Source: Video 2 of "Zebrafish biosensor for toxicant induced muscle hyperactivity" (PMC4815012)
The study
The authors make a transgenic zebrafish line carrying a GFP reporter for the small heat shock protein gene hspb11, and ask how the reporter, muscle structure and movement of embryos respond to various chemicals.

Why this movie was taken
It is the solvent control for the motility observations. Zebrafish embryos were kept in 0.1% DMSO from 9 hours post-fertilization (hpf) and filmed at 48 hpf. The genotype is not stated for this movie. Motility was scored both without touch and after touching the trunk with the tip of a hair; whether any embryo is touched in this clip is not stated. There is a single greyscale transmitted-light view of several whole embryos, with no fluorescent marker; it appears to be filmed from a monitor, so the picture may shift with the camera. Scale bar 2 mm. The frame interval is not given and no clock is visible. No treatment label is visible in the two frames seen; identification rests on the video number and file order.

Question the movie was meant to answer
What movement, if any, do solvent-treated embryos show at this age, and under what circumstances?

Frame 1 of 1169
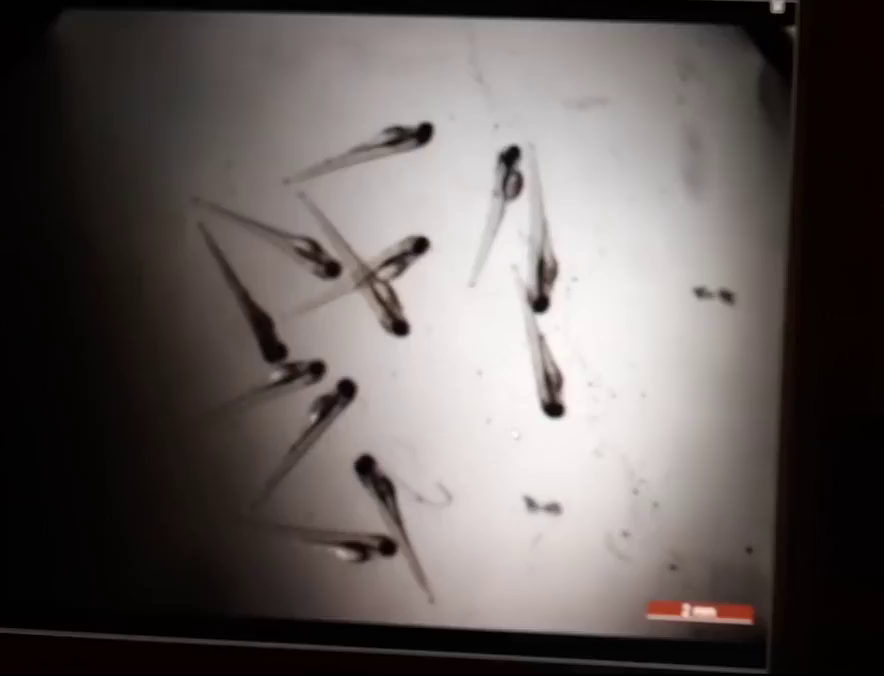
Zebrafish embryos normally have a working escape circuit at 48 hpf, and the clip tests whether solvent alone leaves it intact and when the embryos use it. From other work, touch to the trunk excites Rohon-Beard sensory neurons in the spinal cord [PMC4179717], while touch to the head excites trigeminal neurons. Their signals reach hindbrain reticulospinal cells such as the Mauthner neuron, and spinal interneurons then drive motor neurons alternately on the two sides. Acetylcholine released onto slow and fast muscle fibres triggers calcium release and sarcomere shortening, so the trunk bends sharply and then beats. The early spontaneous coiling has normally faded by this age, while sustained spontaneous swimming only develops at about 4-6 days [PMC4849578], so rest alone would not mean paralysis.

About a dozen embryos are free of their chorions, with pigmented eyes, yolk still attached and bodies close to 3 mm long, all fitting the stated age. Their trunks and tails are straight, with no gross curvature or swelling, and several lie on their sides, as expected before the swim bladder inflates. None is caught in a bend, so their axial muscle is probably relaxed, but one frame cannot separate rest from inability to move. Later frames must show whether they swim spontaneously or only when touched.

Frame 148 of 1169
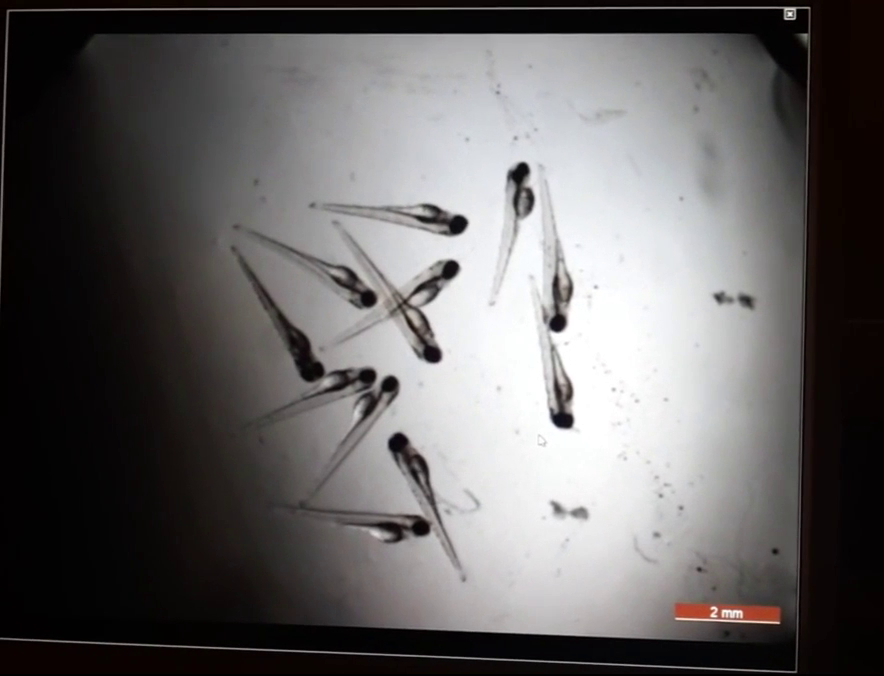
These embryos show no visible swimming over this interval. Every trunk stays straight, with no bend or tail beat, and no hair probe is in view. The uppermost embryo does change heading: its head swings smoothly by about a quarter of a right angle toward its crossed neighbours while its tail moves much less. Spinal-driven swimming would normally bend the trunk and shift the body abruptly, so this slow turn of a straight body is probably passive, carried by moving medium.

The rest of the group supports this, because the embryos also edge gently toward one another relative to debris on the dish, beyond the shared camera shift. Residual flow from handling is a plausible cause, although weak fin movements cannot be resolved.

The axial muscle is therefore probably relaxed between motor bouts, which fits the quiet state known at this age. Brief twitches could still fall between the frames seen, and without a touch the escape circuit remains untested.

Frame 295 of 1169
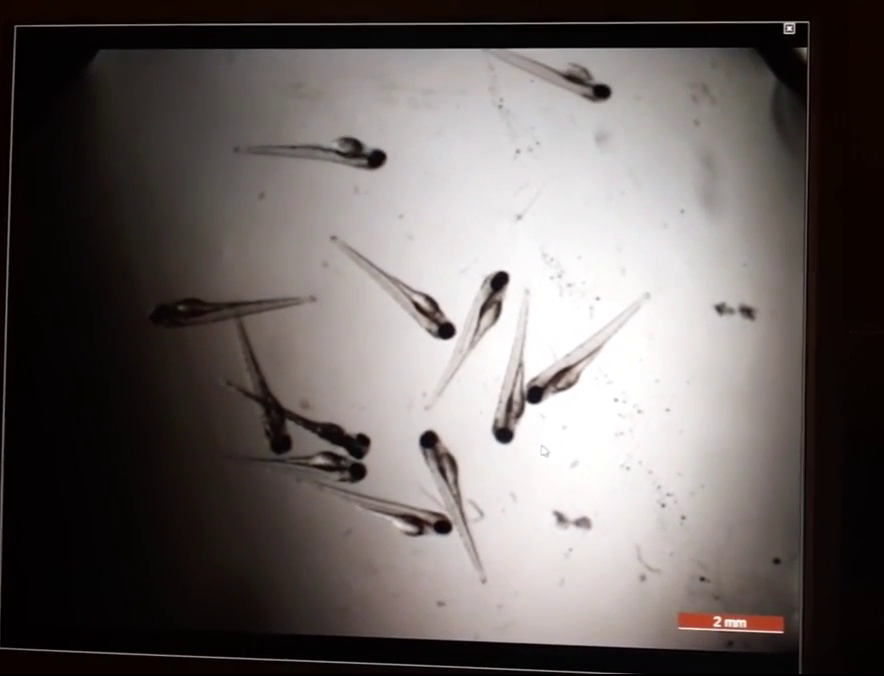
The embryos now answer touch with escape swimming, so the route from skin sensory neurons to axial muscle works in at least several of them. A hair probe enters among still-resting embryos. The crossed pair and the head-up embryo beside them then break formation, and some reappear at the margins or leave the field. Later, with the hair among the lower group, one embryo there is caught as a blurred, doubled, curved image, then is gone. Another, reached by the hair, has moved beside its neighbours when next seen.

Probe-stirred water could carry bodies, and the contacts are not resolved, but nearby embryos barely move, which favours active escape. Skin sensory neurons probably recruited hindbrain and spinal circuits to drive alternating contractions.

The bouts end quickly: relocated embryos lie straight again, and some only drift or turn slowly. The earlier stillness was therefore quiescence rather than general paralysis, though not every embryo has been tested.

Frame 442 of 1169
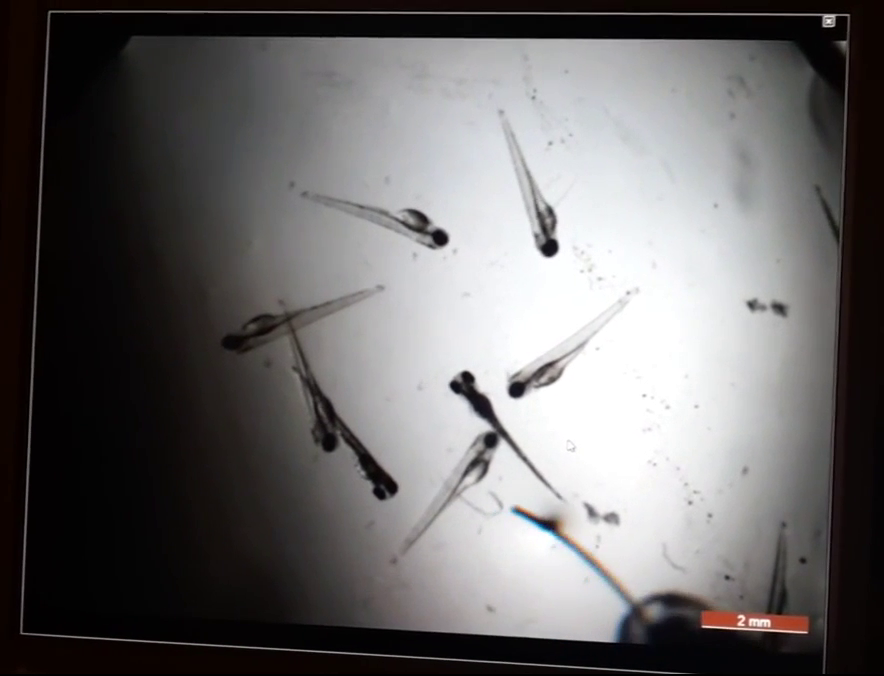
One embryo swims off before any hair reaches it, and others then escape where the hair touches, so the swimming circuit answers touch but is not strictly tied to contact. The head-up embryo of the upper group leaves first, beating its tail and swimming out of the field while the arriving hair tip is still more than 4 mm away; embryos nearer the hair stay put. Vibration from the entering probe could have triggered it, or it was spontaneous. Later an embryo swims in from beyond the field and travels about 9 mm before resting, again with the hair at least 4 mm away, although an unseen touch outside the field may have started it.

Touch explains the next bouts better. The head-down embryo beside the angled one leaves as the hair sweeps over the two, as a curved, blurred body. The central diagonal embryo bends into a C with the hair tip beside it and darts several millimetres, and one from the lower cluster does the same. Rohon-Beard or trigeminal neurons probably triggered fast-muscle contraction on one side, followed by tail beats.

Responses vary. The angled embryo only swivels by about 15 degrees and rolls briefly dorsal-side up as its neighbour leaves. The lower head-up embryo rolls dorsal-side up as the hair sweeps over it and stays there without swimming; weak muscle activity or a push could explain either roll. The uppermost embryo's slow, straight-bodied turn still looks passive.

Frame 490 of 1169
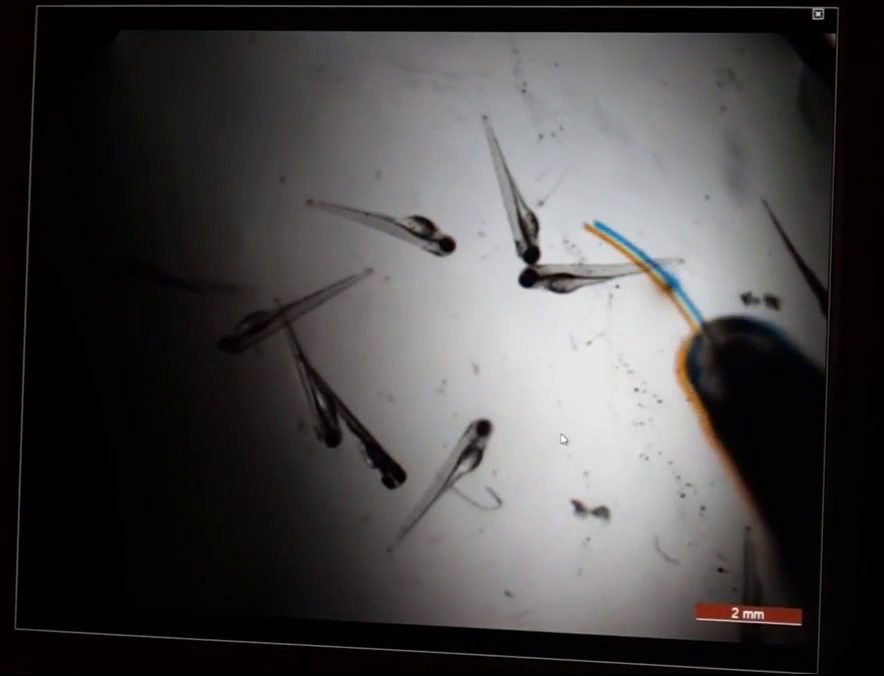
The embryo that had settled dorsal-side up now escapes after the hair lies along its body, the most direct sequence of contact and response so far. It stays straight when the hair first crosses its tail. The hair then lies along its whole length as far as the head and shifts the straight body slightly with it. Only after that does the embryo curl strongly ahead of its old position and swim, curved and blurred, across the field to the crossed pair, where it comes to rest about 5 mm away. Rohon-Beard cells along the trunk and trigeminal neurons at the head were both within reach of the contact, so either could have started the fast bend and tail beats. The lack of response to the first pass suggests that light or brief contact at the tail was not enough.

The side-lying neighbour beside its trunk barely moves, so stirred water is an unlikely explanation. The angled embryo does shift and swing round, ending straight and head to head with the uppermost one. The hair sweeps it along at that moment, so this was probably a push, although a brief contraction could contribute. It then stays still with the hair over its tail, though actual contact is uncertain.

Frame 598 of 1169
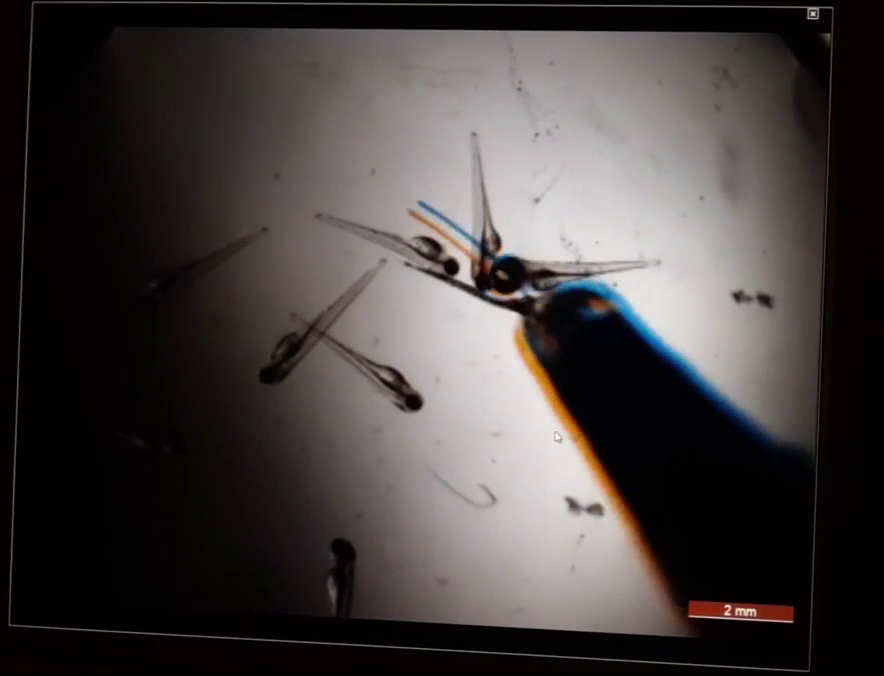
An untouched embryo swims while several embryos under the hair are mostly pushed, so movement and contact do not always go together. The embryo at the margin first drifts straight, then launches with the hair and its holder more than 5 mm away, covers about 3 mm with its tail curved and beating, and stops. The shaft only comes alongside later, so neither it nor a touch started this bout. Spinal circuits probably fired spontaneously, though vibration or moving water from the probe could have contributed.

The head-down embryo beside the crossed pair shifts slightly as the hair crosses its middle. When the hair hooks at its head, the head swings about 3 mm with the hair tip while its tail moves less than 1 mm, and the body is left straight, pointing elsewhere. That path follows the hair, so a push explains most of it; the brief bend seen at the start could also include a contraction. The next upward sweep leaves an embryo dorsal-side up beside the uppermost ones, probably this same one.

The lower head-up embryo behaves differently: its tail blurs as the hair sweeps its rear, and its place is empty almost at once. Rohon-Beard neurons probably triggered this fast escape, although its path is not seen. The angled embryo swivels straight-bodied as the hair goes and returns, so its earlier turn was probably also passive.

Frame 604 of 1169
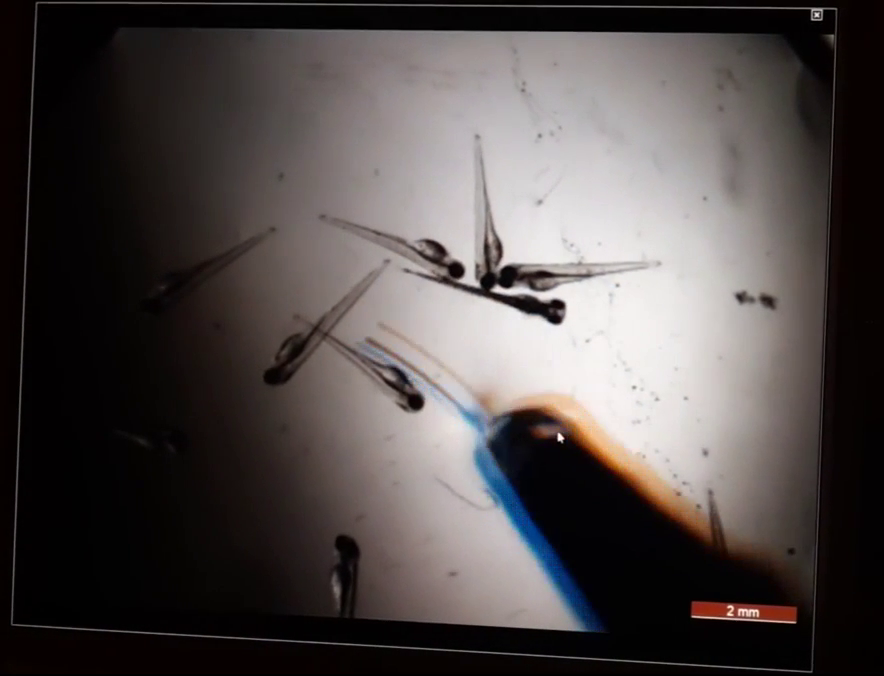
The visible embryos stay at rest as the hair leaves the upper group and reaches the lower crossed pair, so a nearby moving probe does not by itself trigger swimming. The hair passes over the body of the dorsal-side-up embryo and close to the angled embryo's head. Both stay straight, and their neighbours hold position once camera shift is allowed for. The hair then lies along the trunk of the lower embryo in the crossed pair, again with no bend or displacement.

Touch neurons in the skin were probably not deformed enough to recruit the escape circuit, perhaps because the hair was above the body. A high threshold or a recent response could also explain this, and a delayed response is still possible. The probe sweeps a few millimetres without carrying bodies along, so drag was weak here, although it may have turned embryos earlier.

A straight tail appears beside the shaft, probably uncovered rather than newly arrived.

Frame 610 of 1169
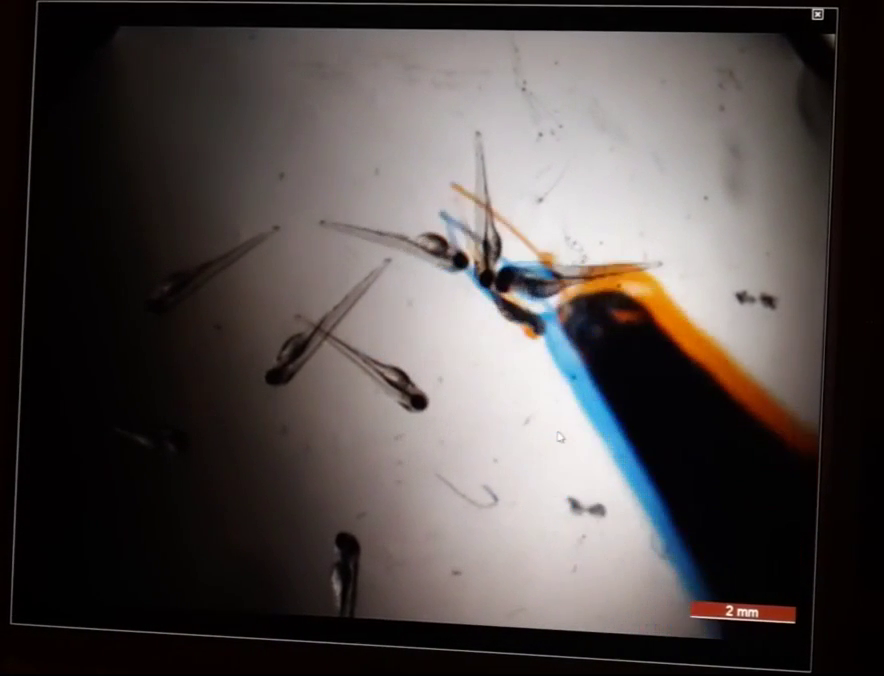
The dorsal-side-up embryo turns abruptly as the hair sweeps through it, but more probably because it is pushed than because it escapes. It stays straight as the returning hair reaches its trunk. The hair then travels up across the body, and the embryo swings round with it: the tail is carried toward the neighbours' heads while its own head swings the other way by roughly half a millimetre, like a lever turning about its middle. No bend shows in the visible body, and it does not travel away.

A touch-evoked turn would normally start with a strong curve of the trunk, as axial muscle on one side shortens ahead of the other. A small contraction of this kind cannot be excluded beneath the crossing hair, and touch neurons in the trunk skin may well have been stimulated. General water drag is less likely, because the adjacent embryos keep their places and only the angled one pivots slightly, still straight. The lower crossed pair remains still after the hair leaves, showing no delayed response, so the earlier pass over it was probably missed or weak contact.

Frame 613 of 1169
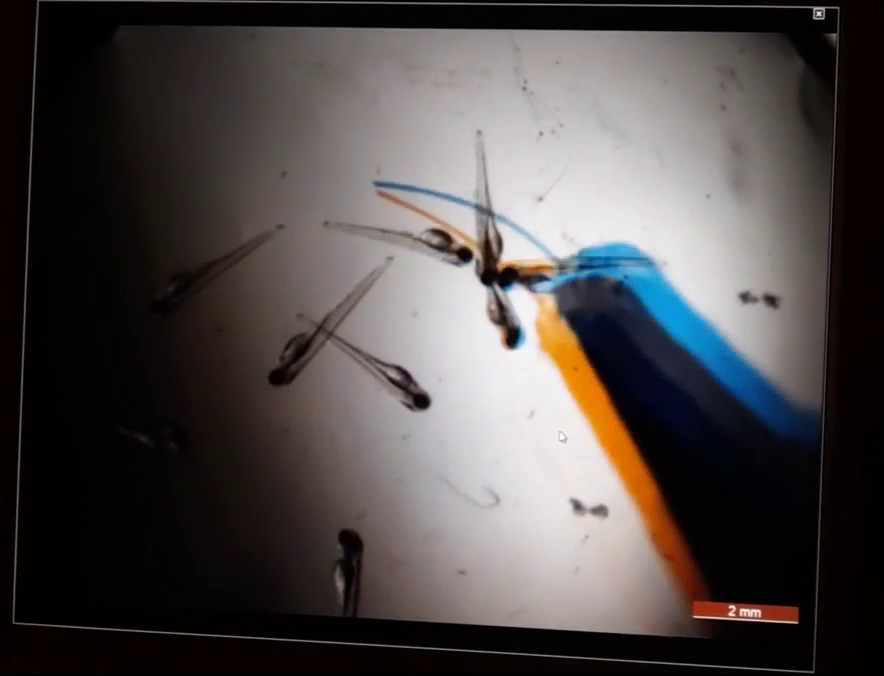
The dorsal-side-up embryo finishes its turn without swimming away. Its head swings a little farther and its front body turns about 30 degrees, mostly early in the interval, then it settles. The visible front is straight, with the rest hidden beneath its neighbours' heads.

A push from the sweeping hair, or release as it lifted away, best explains a turn of a straight body with no propulsion. Axial muscle on one side might instead have contracted briefly after trunk touch and then relaxed, giving a turn without the tail beats needed for swimming, but no bend is seen to support this.

The hair next passes across the trunk of the uppermost, head-down embryo, which neither bends nor shifts. Contact was probably missed or below threshold. The angled embryo pivots only slightly and the lower crossed pair stays at rest.

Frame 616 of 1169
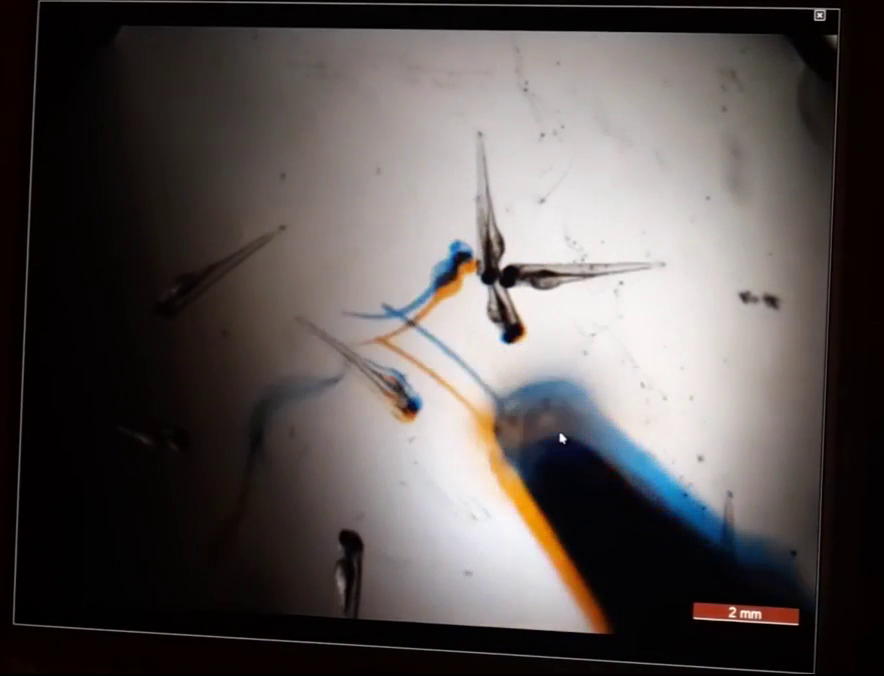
One embryo of the lower crossed pair now escapes, the clearest active response of this bout. It lies straight while the hair is still beyond its tail, then abruptly leaves as the hair sweeps down past its tail tip. It reappears as a faint body thrown into an S-shaped bend about 2-3 mm farther along its original heading. Its partner's head shifts only slightly, so drag could not readily account for this. Rohon-Beard neurons in the tail skin probably triggered the circuit, with fast muscle on the two sides contracting in turn to bend the trunk both ways and drive the embryo away from the hair.

The angled embryo also swings steeply and curves, but its tail follows the hair and stays close against it, while its head stays near the uppermost embryo. The hair probably pushes it, although a contraction may add to the bend.

The dorsal-side-up embryo holds its new heading without swimming away, as expected if the hair had simply pushed it.

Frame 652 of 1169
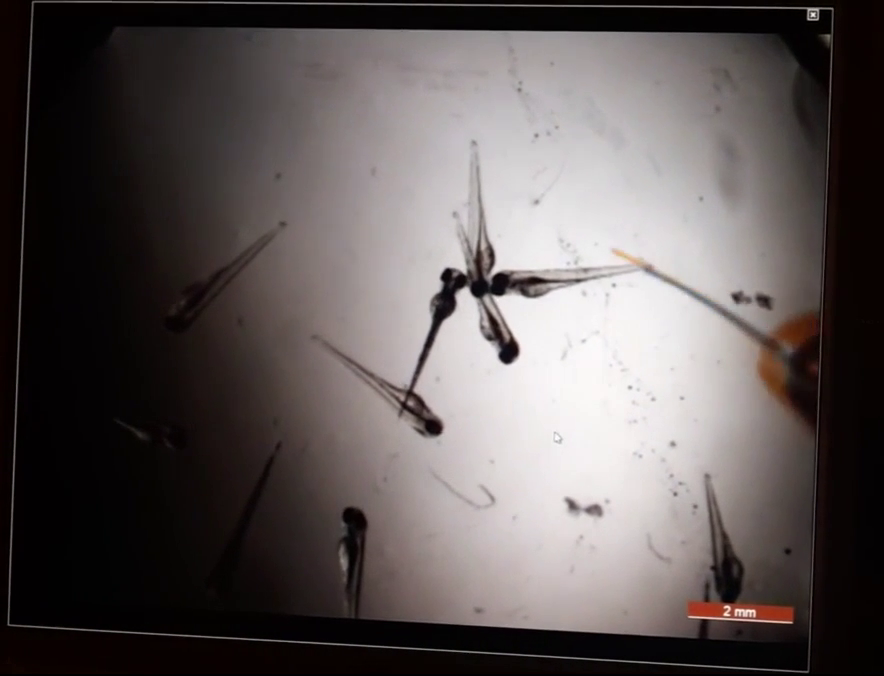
The escape in the lower pair was brief: the fleeing embryo soon lies straight, only about 1 mm farther on, and stays there. Its swimming circuit has probably fallen silent, letting the axial muscle relax. Its former partner also slides forward, straight-bodied, by roughly half a millimetre as the hair withdraws. Contact with the angled embryo or stirred water could explain this better than swimming.

The angled embryo straightens once the hair leaves and stays beside its neighbours, with its tail now across the partner. This strengthens the view that the hair bent it. It then settles dorsal-side up, both eyes showing, perhaps through a righting response or simply a passive roll.

The earlier dorsal-side-up embryo also lies straight and in place, its tail emerging beyond the neighbours' heads. The others rest or drift slowly during the probe's absence, so quiescence returns without touch. The hair now reaches the tail tip of the horizontal embryo, with no response yet.

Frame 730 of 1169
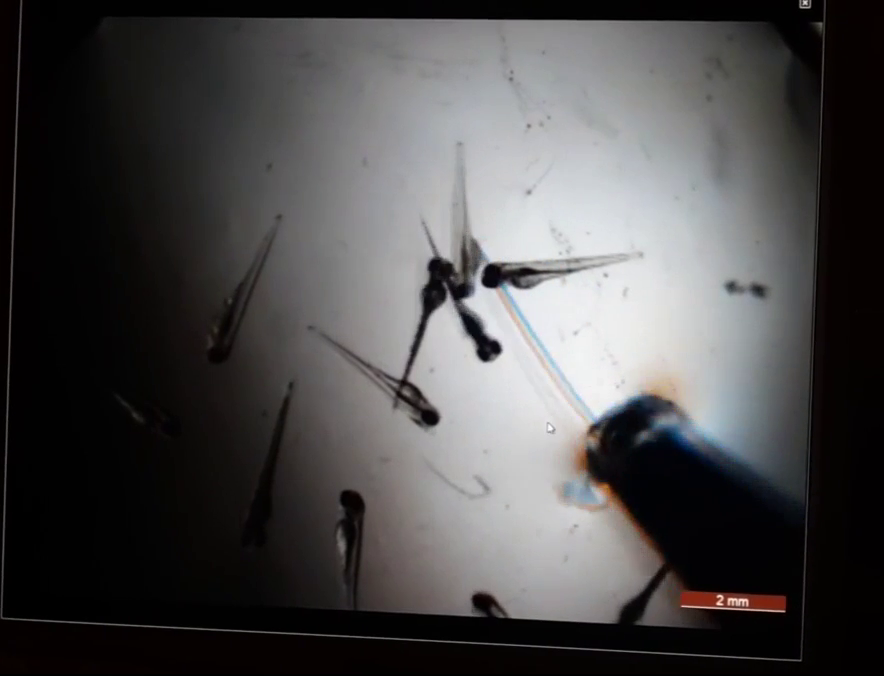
The visible embryos make no confirmed escape here, even with the hair working around the group. The horizontal embryo stays straight and in place as the hair passes from its tail tip over its body, returns, and finally lies at its head. Its sensory neurons were probably not stimulated enough to recruit the escape circuit, because contact was missed or weak; a raised threshold is also possible.

The uppermost, head-down embryo may be starting to respond. When the hair reaches its yolk region, its front body blurs and the embryo lies a few tenths of a millimetre from its previous place. A push would look similar, since no trunk bend is seen.

The angled embryo's lower neighbour rolls from its side to dorsal-side up and pivots slightly, through weak righting activity or passively. Farther away, one straight embryo turns slowly and another drifts about a millimetre, as carried bodies would. Two embryos also come into view near the margin; the tail of one slides in gradually, so neither arrival demonstrates swimming.

